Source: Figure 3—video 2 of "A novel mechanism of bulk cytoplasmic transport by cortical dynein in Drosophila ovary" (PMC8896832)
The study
The authors image living Drosophila egg chambers, in which nurse cells are joined to the oocyte by cytoplasmic bridges called ring canals, and ask how nurse cell contents reach the growing oocyte and what microtubules and the motor dynein have to do with it.

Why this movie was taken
To image an organelle and microtubules at the same time in one nurse cell-oocyte ring canal. No knockdown is mentioned for this movie. After a title card, the caption indicates a whole egg chamber view (scale bar 50 µm) and a zoom on the ring canal (scale bar 10 µm). In the zoom, two grey panels show the same field: left, Golgi units (RFP-Golgi, small spots) together with F-Tractin-tdTomato, an actin label marking the ring canal; right, microtubules (Jupiter-GFP, a tagged microtubule-associated protein). A clock in seconds is printed and reads 300 sec in the last frame. Frame interval and egg chamber stage are not given for this movie. Which side is the oocyte is not labelled in the zoom.

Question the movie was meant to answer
How do Golgi units and microtubules each behave in and around the ring canal, and how do the two compare?

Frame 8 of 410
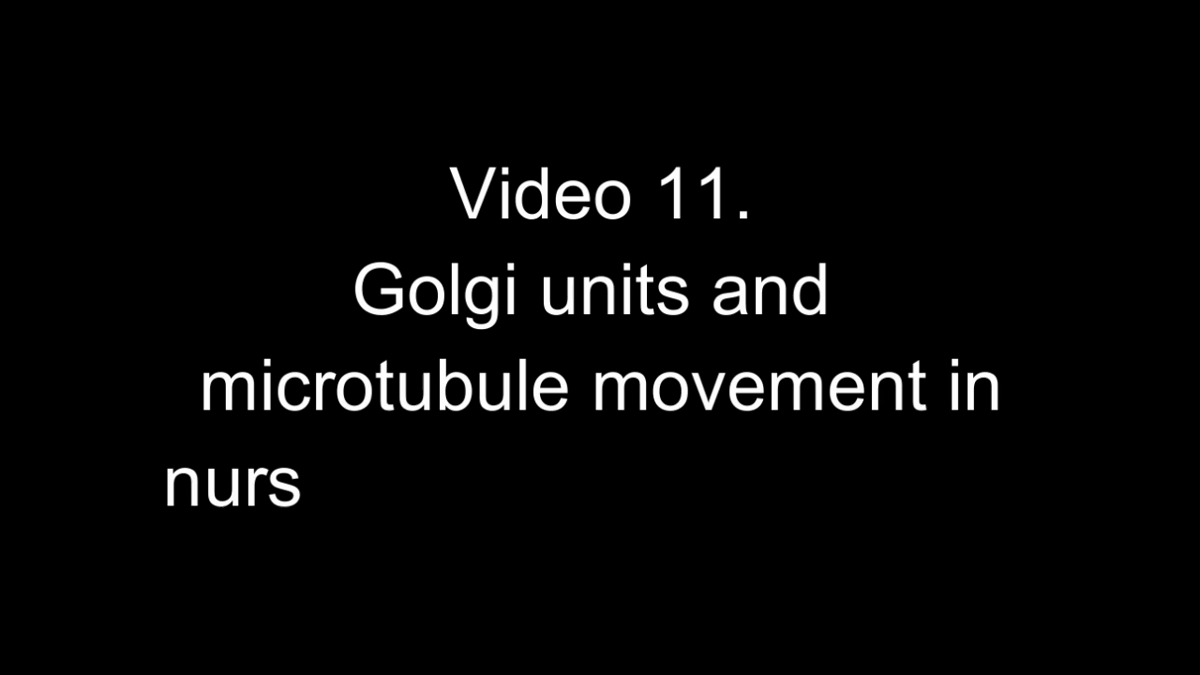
The system is the Drosophila germline cyst, in which fifteen nurse cells and one oocyte remain joined by ring canals, the actin-lined bridges left by incomplete cell divisions. The oocyte is largely silent in transcription, so it grows on what the polyploid nurse cells make: mRNAs, proteins and organelles, including Golgi units, which in flies are scattered small stacks instead of one ribbon. In other work, dynein, a minus-end-directed motor, is needed for oocyte growth, and microtubules extend through the ring canals.

How dynein moves the cargo is the open point. It could carry each Golgi unit along a stationary microtubule, in which case Golgi units should pass through while the filaments hold still. Alternatively, cortically anchored dynein could slide microtubules, or cytoplasm could flow and sweep everything along, so that Golgi units and microtubules would travel together at similar speeds. Pressure-driven flow is a further possibility, best known from late nurse cell dumping. Imaging RFP-Golgi and Jupiter-GFP in the same canal, with F-Tractin marking its rim, allows that comparison, although matched motion alone would not identify the driving force.

No cells are visible yet: this frame is a title card still being written, announcing "Golgi units and microtubule movement", so the canal's state and the direction of any transport remain unknown.

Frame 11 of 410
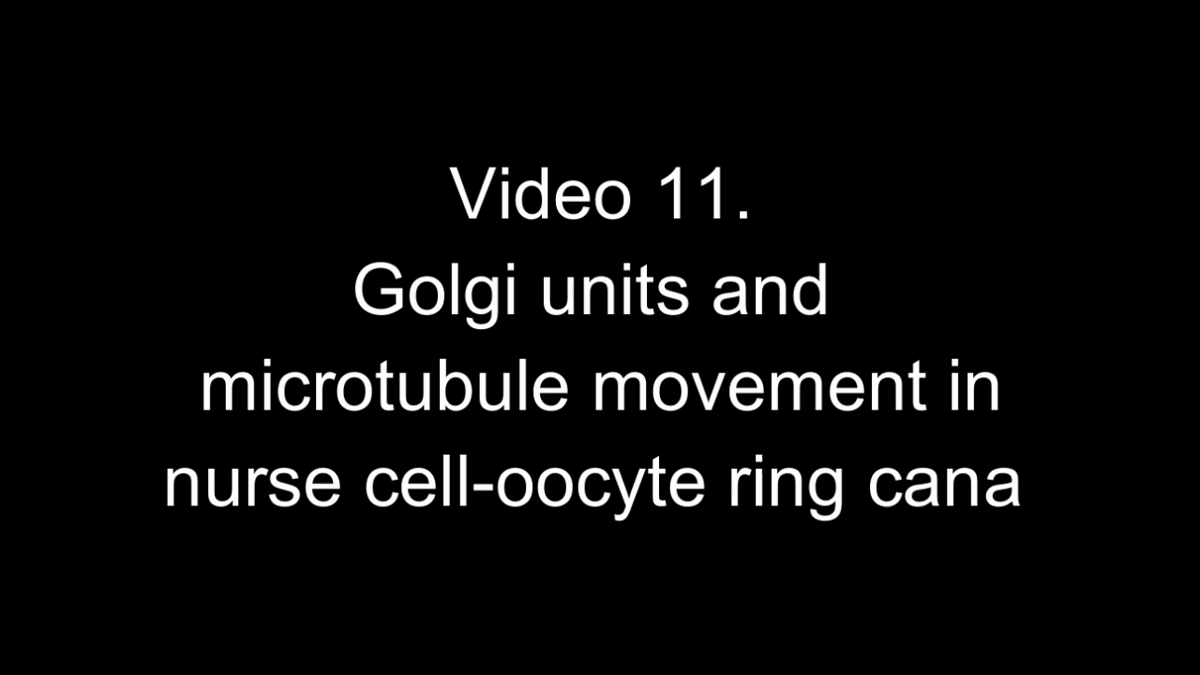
The egg chamber is still not in view: the title card has only finished naming its subject, the nurse cell-oocyte ring canal, so nothing about Golgi units, microtubules or transport direction can be read yet.

The choice of canal does matter for the biology. In the Drosophila cyst only four nurse cells connect directly to the oocyte, and the other eleven must pass their contents through those four, so these canals are the last gates for everything the oocyte receives. Cargo crossing one is therefore leaving a nurse cell for its final destination, whereas movement between two nurse cells could be only a relay step. Because the title says both Golgi units and microtubules move, the informative test will be whether they cross the actin rim in the same direction and at similar speeds, or whether Golgi units outpace the filaments.

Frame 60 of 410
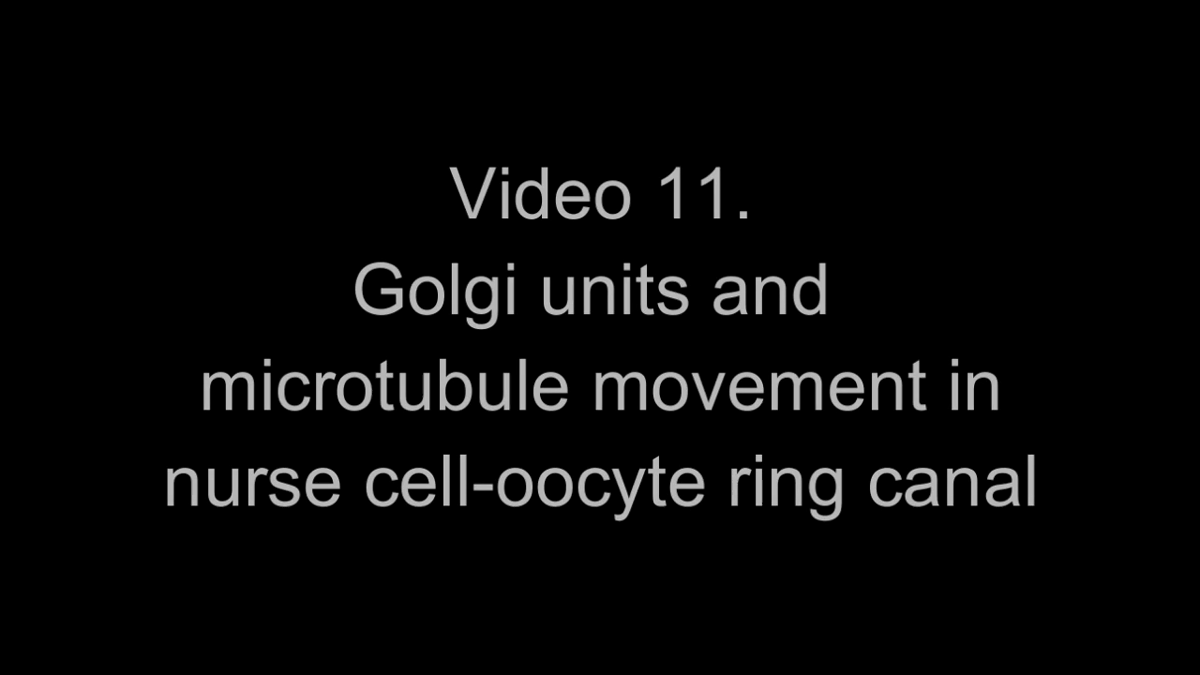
The egg chamber is still out of view, because the title card has only been completed and begun to fade, so there is no evidence yet about the ring canal, its Golgi units or its microtubules.

One point will matter for reading the microtubule signal once it appears. Jupiter binds along the length of microtubules, so Jupiter-GFP shows whole filaments instead of only their growing ends. A filament that lengthens into the canal by polymerisation could therefore look like one that is being transported through it. Transport would be better supported if a recognisable bend, a short fragment or both ends of a filament shifted together past the F-Tractin-marked rim. Golgi units are discrete spots and should be easier to follow.

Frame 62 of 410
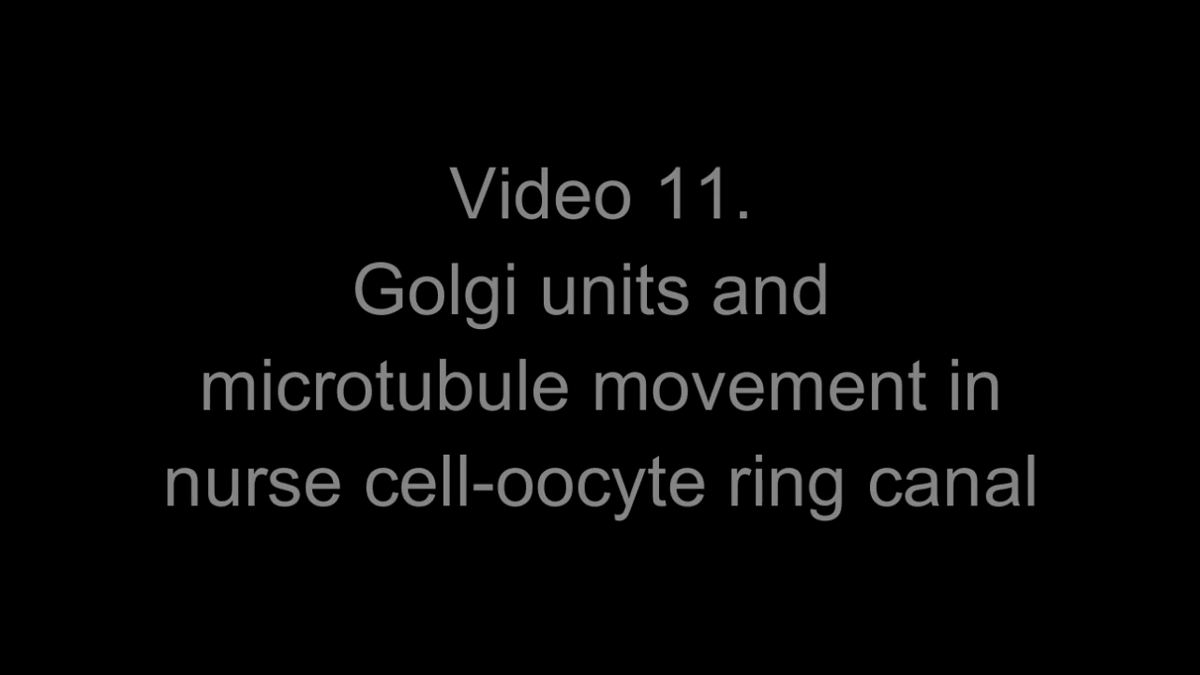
The egg chamber has still not appeared, since the title card is only fading further, so the behaviour of Golgi units and microtubules in the ring canal remains untested.

One limit on the coming comparison can be set out now. The oocyte side is not labelled in the zoom, so direction of transport will have to be inferred from anatomy in the whole-chamber view: nurse cells carry large polyploid nuclei and lie anterior, while the oocyte sits at the posterior end. Without that orientation, Golgi units and microtubules could be shown to move together, but not that they move toward the oocyte.

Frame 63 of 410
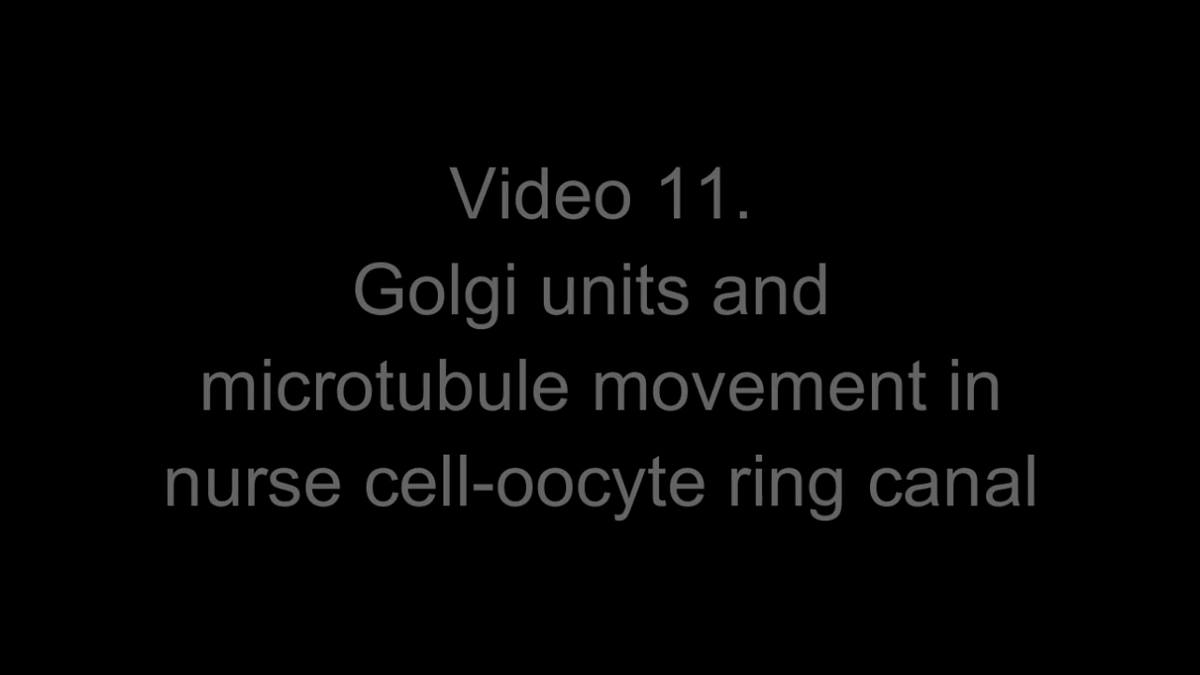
The egg chamber is still hidden behind the fading title card, so this interval says nothing new about how Golgi units or microtubules behave in the ring canal, and the dimming is an edit, not a change in any cell.

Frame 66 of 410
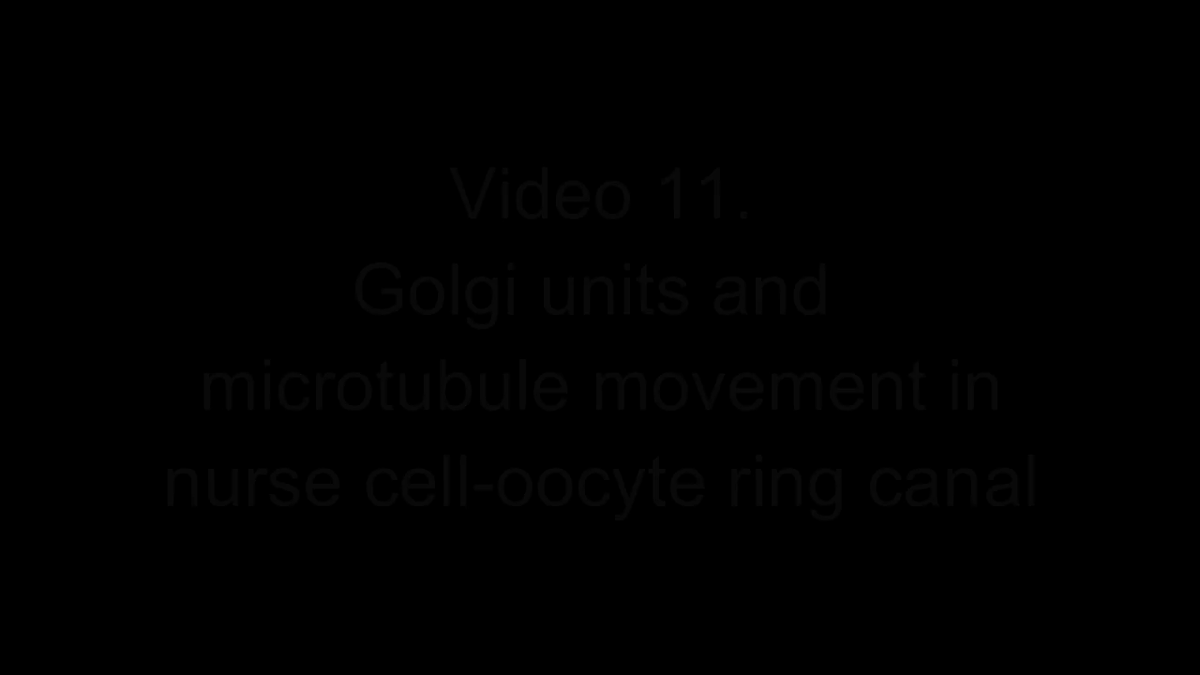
The egg chamber remains out of view while the last trace of the title card fades, so this interval adds no evidence about Golgi units, microtubules or the direction of transport through the ring canal.

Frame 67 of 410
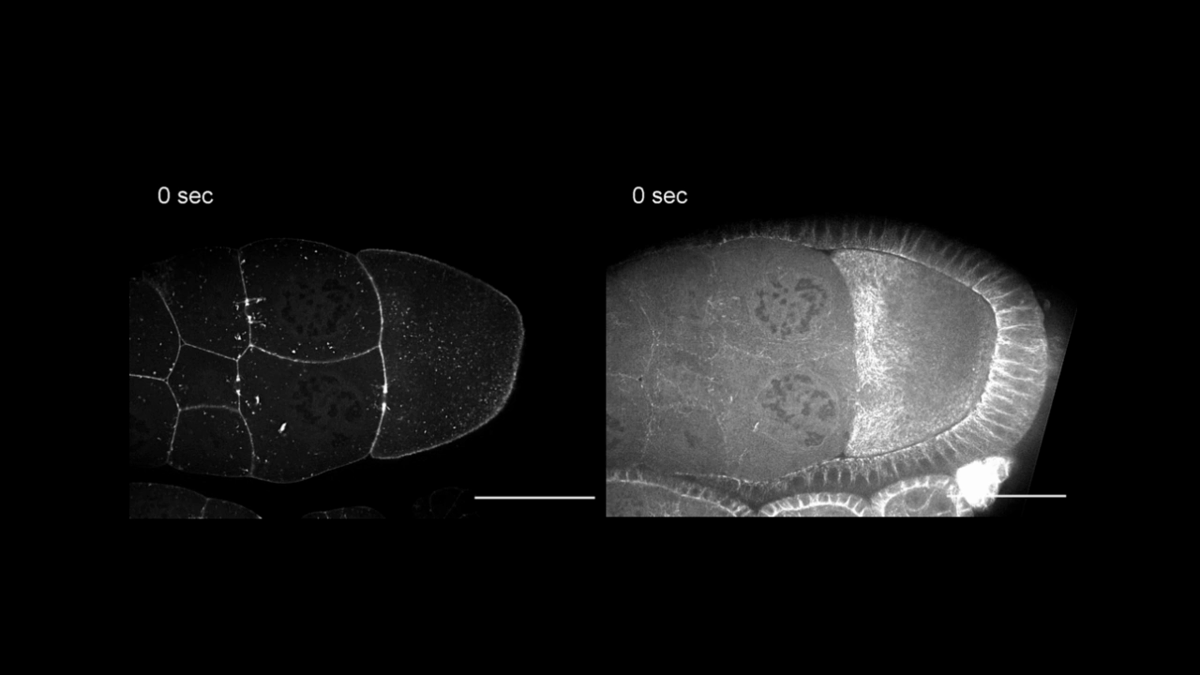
The egg chamber is now visible at 0 sec, and its anatomy supplies the orientation needed earlier: large nurse cells with big polyploid nuclei lie anterior, and the oocyte lies posterior, capped by columnar follicle cells. The still-large nurse cells and the follicle layer suggest about stage 9–10, before late dumping. F-Tractin outlines the germline cortices, and paired bright marks on the lower nurse cell–oocyte border are probably a ring canal rim cut side-on.

Golgi units are scattered in nurse cells and oocyte alike, which fits a shared supply but cannot show where each spot came from. Jupiter-GFP shows a dense microtubule mesh along the oocyte's anterior, thinning toward the posterior, whereas nurse cells have sparser filaments. That gradient is known from stage 9, when oocyte microtubules arise at the cortex, densely at the anterior corners and least at the posterior pole [PMC4580948]. The anterior mesh is interrupted by a clear gap directly behind the paired marks, so something about the canal probably keeps filaments out there, though a single time point cannot say whether inflow or sparse nucleation is responsible.

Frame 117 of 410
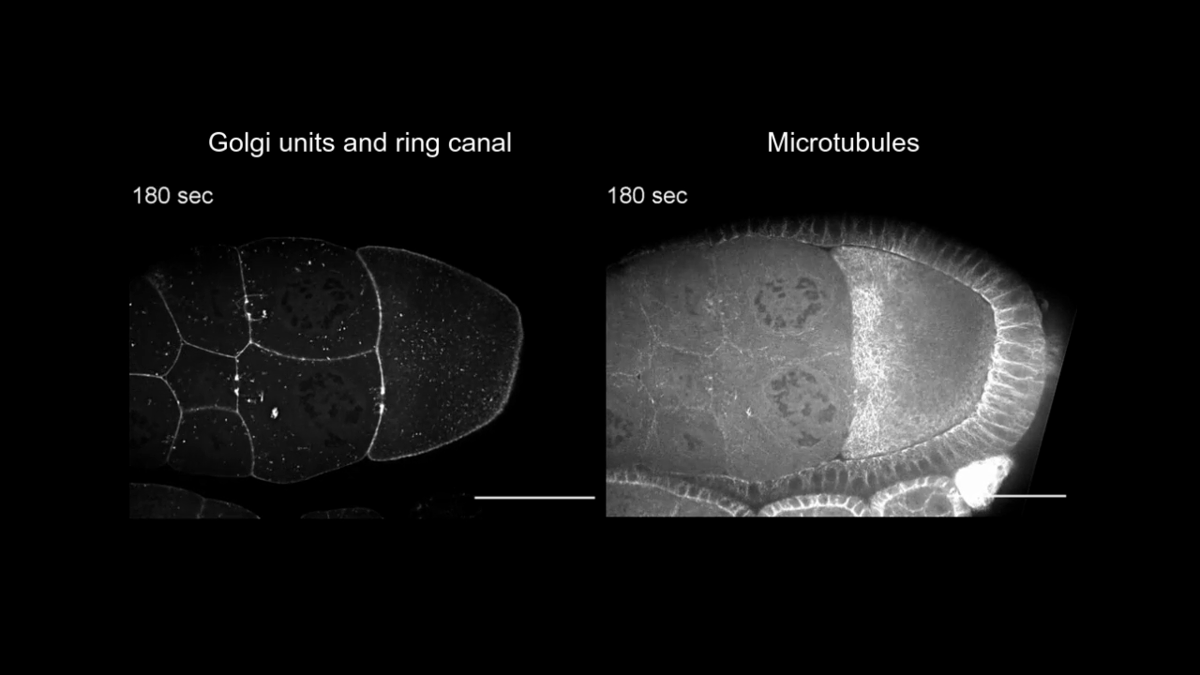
The nurse cells stir their cytoplasm while the cyst's architecture holds nearly steady. Over 180 s the F-Tractin borders, cell sizes and nuclei barely change, so no rapid nurse cell emptying is under way; that argues against late-style dumping here but does not exclude gentler flow. The paired actin marks on the lower nurse cell–oocyte border also persist, strengthening their reading as a ring canal rim.

Inside these borders, Golgi units keep changing arrangement in nurse cells and oocyte. A large bright body in the lower nurse cell turns and moves about 7 µm, mainly parallel to the oocyte border and not toward it, so nurse cell motion is not uniformly posterior. It appears in both channels, so it may be an aggregate and not a Golgi unit. Motors, moving microtubules or local flow could all produce this stirring.

Jupiter-GFP keeps its dense anterior band in the oocyte, but the gap behind the probable canal fills in part, from roughly a third to nearly two thirds of the neighbouring mesh signal. Filaments are therefore moving into or growing across that zone. At this scale neither Golgi units nor microtubules can be followed through the canal.

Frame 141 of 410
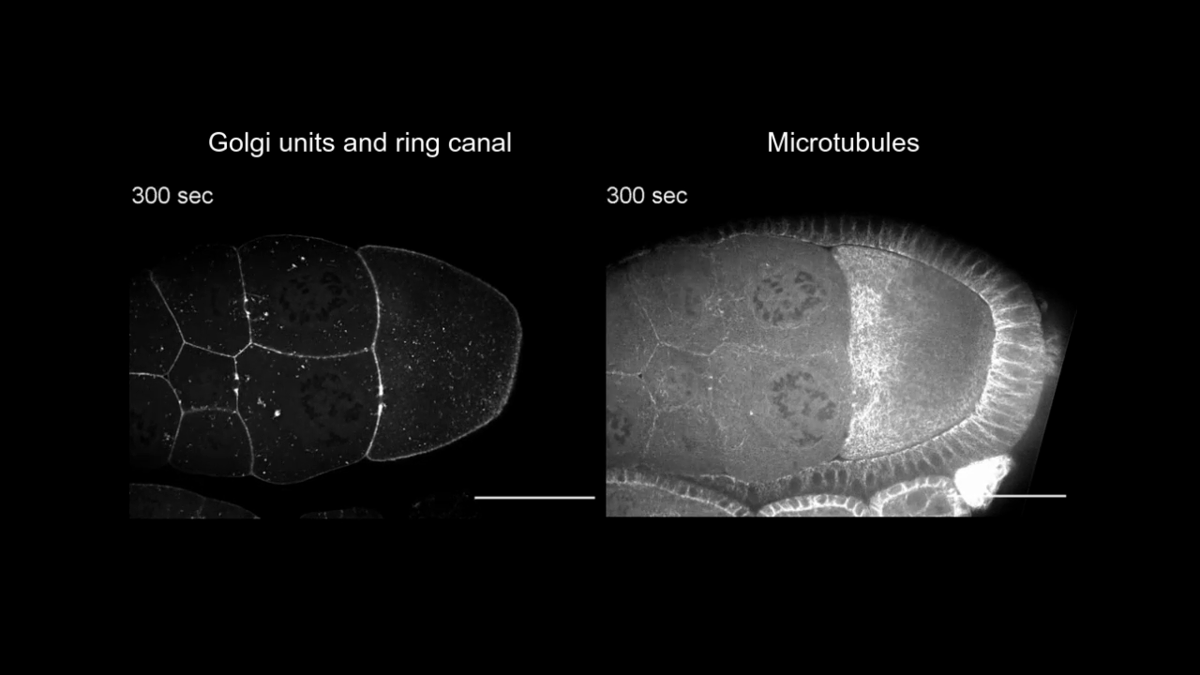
The cyst keeps stirring its contents without obviously changing shape, so from 180 to 300 s transfer, if it is occurring, is gradual. Nurse cell and oocyte borders hold, and the paired actin marks of the probable ring canal stay in place. Golgi units go on rearranging in both cell types. The large body in the lower nurse cell, which moved about 7 µm earlier, now shifts only about 1 µm, so movement there is intermittent or varies locally, unlike a steady sweep toward the oocyte.

Jupiter-GFP remains densest along the oocyte's anterior, but its fine texture keeps changing, so a stable gradient overlies a mobile network. The gap in the mesh beside the probable canal, present since 0 s, stays about as filled as at 180 s, while a thicker strand comes to border it by 270–300 s. Nurse cell cytoplasm entering there could be compacting the filaments into that strand, but local bundling or a focus shift could look similar. Passage of Golgi units or filaments through the canal still cannot be resolved.

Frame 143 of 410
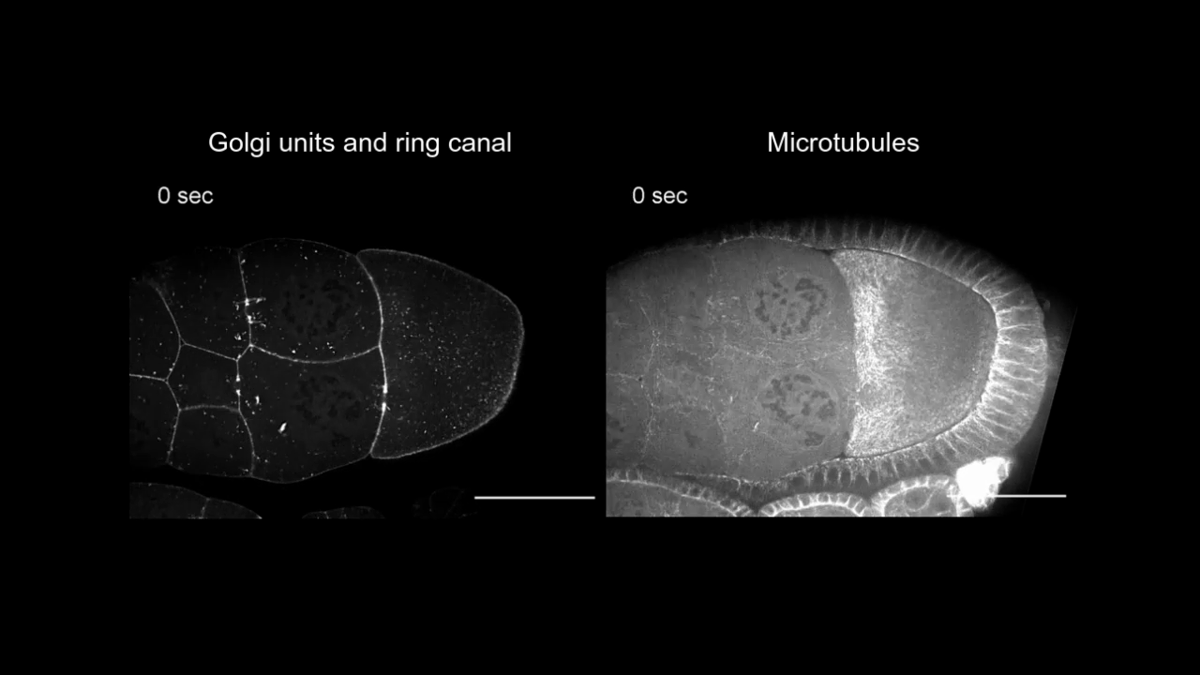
The egg chamber has not reset itself. The clock has returned to 0 sec, so the sequence is replaying, and these two frames give a start-versus-end comparison instead of new time. Over the 300 s the oocyte's outline in this section becomes nearly 4% larger: the nurse cell–oocyte border near the canal bows about 1 µm toward the nurse cells while the posterior tip hardly moves. Slow filling of the oocyte would do this, but a small focus shift through a rounded cell would too.

Golgi units redistribute: the bright, partly streaky material beside an upper nurse cell–nurse cell border at 0 sec, some of it probably actin strands, is sparser at the end. The large body in the lower nurse cell ends about 6 µm from its start, with no net progress toward the oocyte.

The gap in the oocyte's dense Jupiter-GFP mesh beside the probable canal is clearest at 0 sec and partly filled by 300 s. That fits a persistent but fluctuating microtubule-poor zone, perhaps maintained by incoming nurse cell cytoplasm, though sparse local nucleation could also explain it. Canal passage remains unresolved.

